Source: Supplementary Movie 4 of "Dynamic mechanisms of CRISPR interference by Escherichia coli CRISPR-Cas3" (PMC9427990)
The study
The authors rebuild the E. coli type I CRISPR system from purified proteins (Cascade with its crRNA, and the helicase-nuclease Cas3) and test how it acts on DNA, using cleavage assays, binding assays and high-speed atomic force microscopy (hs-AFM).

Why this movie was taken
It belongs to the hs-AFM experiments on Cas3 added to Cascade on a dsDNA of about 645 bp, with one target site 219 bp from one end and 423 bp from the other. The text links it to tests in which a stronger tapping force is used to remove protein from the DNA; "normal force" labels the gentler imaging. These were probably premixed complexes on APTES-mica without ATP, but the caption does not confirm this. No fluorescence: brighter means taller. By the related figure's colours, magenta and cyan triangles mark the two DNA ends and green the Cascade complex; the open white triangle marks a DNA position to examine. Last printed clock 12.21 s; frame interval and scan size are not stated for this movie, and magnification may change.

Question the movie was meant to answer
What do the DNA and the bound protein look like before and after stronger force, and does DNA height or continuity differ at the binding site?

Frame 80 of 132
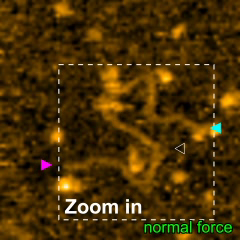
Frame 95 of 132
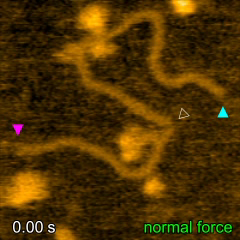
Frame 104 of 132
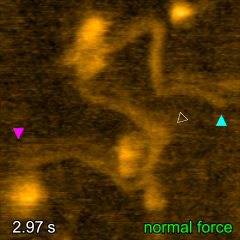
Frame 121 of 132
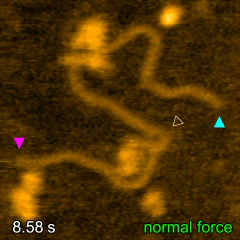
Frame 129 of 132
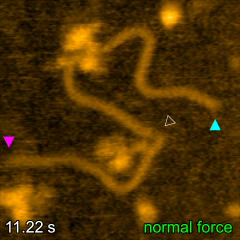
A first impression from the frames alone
A persistent, one-sided low spot in the duplex at the stripped target. Frames: once Cascade is gone, the long arm drops to roughly two-thirds to four-fifths of its usual signal just before the corner, then recovers in the short arm. The drop appears in the combined wide scans (66-79) and in most of the closer view outside the blur at 2.6-3.0 s. The long arm's own outer bend mostly keeps its height. Known: Cas3 nicks the displaced strand of the Cascade R-loop, and single-stranded DNA is usually lower than duplex in AFM. Inference: this may be a short frayed or single-stranded stretch at a nick. Because it lies on one side of the corner, it might mark one edge of the R-loop. Tip tracking at a very sharp bend, a residual R-loop, or damage from hard tapping could also explain it.

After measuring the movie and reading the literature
Low spot in DNA at Cas3's target
In one DNA molecule, a narrow low spot remained near the target site after the protein was knocked off by harder tapping; the authors had already plotted it in this molecule and read it as a cut in one strand, though a sharp bend may account for part of it.

Cas3 is expected to cut one strand of the DNA that Cascade has opened and, without ATP, to stop there; the authors' own assay shows this cut. This movie strips the protein off by hard tapping and asks what the bare DNA looks like.

The tests that would settle the cause, nuclease-dead Cas3, ligation, an equally sharp uncut bend and a rotated scan, are not in the movies. What follows is from one molecule.

A low spot is there, but it is shallower and less certain than a simple trace suggests. My traced ridge put it at 0.64 of the long arm, the lowest point on that arm in 36 of 38 frames. A check on synthetic, perfectly uniform DNA showed that tracing cuts the corner and invents a dip of 0.69-0.83. I therefore used a trace-free measure: the highest level at which the two arms stay joined. In the three averages this is 0.73-0.75 at the corner, against 0.85-1.00 for noise-free uniform DNA, and lowest of 14 places in two of three averages. In single frames it is lowest in only 18 of 38. A sharp blurred corner can thus supply part of the loss, probably not all. The spot lies about 140 and 79 nm from the ends, close to the designed target.

The one-sidedness is a tendency, not a result. The low point leans to the long arm in 28-32 of 38 frames, by about 2 nm, half the width of DNA in these scans. It moves with time, a simulated corner leans the same way, and material touches the short arm.

Movie 3 gives no clear repeat: 8 of 24 single frames.

The source paper already reports the finding. Supplementary Fig. 18b plots this molecule's height with a dip to about 1.3 nm at 80 nm, marked as the nick. The authors count 55 of 89 loci as lowered, 1.34 versus 1.96 nm, show a similar dip in DNA nicked by a known enzyme, and report none after removing Cascade alone, with one pictured example whose turn is wider. A reviewer's doubt about kinks prompted these heights.

The best reading remains the authors' nick, at about 55% for this molecule, with corner geometry at about 28%. Nothing new is established beyond print; the side of the corner is below this movie's resolution.

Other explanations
1. Corner geometry (tip blur, tracking, and for traced profiles cutting the corner): about 28% as main cause, likely some contribution. For: uniform synthetic DNA gives a traced ratio of 0.69-0.83, and a sharp blurred corner a noise-free saddle of 0.85 and lowest-of-14 in 12 of 30. Against: the real averaged saddle is 0.73-0.75, below every noise-free model; the authors' artificially nicked DNA dips at the known nick; their Cascade-only example does not dip, but its turn is wider and its pixels coarser.
2. Residual R-loop or short single-stranded gap: about 8%. Against: Cascade alone makes an R-loop too, yet no dip is reported.
3. Damage from strong tapping: about 7%. Against: Cascade-only DNA tapped hard shows no dip; one example pictured, no count found.
4. Drift or time filter creating the dip: about 2%. Drift blurs frames 102-104 and hides it.
5. Protein bridge raising the short-arm side: explains asymmetry, not the dip.

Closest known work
PMC9427990 (source, opened): same molecule, same dip, same reading, with population data. Left as new: only the possible long-arm offset, which is unresolved.
PMC5681550 (opened at passages): hs-AFM of Cas9 cutting, with height profiles along Cas9-bound DNA; no dip at a bare nick in the passages read.
PMC3166059 (opened at passages): finite tip-sample contact area lowers measured DNA height; supports caution, no nick.
PMC4267637 (search listing only): AFM of DNA bending versus kinking; no Cas3 in the listing.

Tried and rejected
Traced-ridge ratio 0.64 as a depth: rejected after synthetic uniform DNA gave 0.69-0.83. Fixed-contour single-frame minimum: unstable. DNA width at the dip: the neighbouring arm enters the section. Wide frames 53-59: no clear dip. Movie 3 single frames: noise as deep as the corner. Trace-free saddle per frame: noise lowers all saddles (controls 0.76-0.93), so averages were used. Searches gave no closer AFM study of a Cas3 nick.

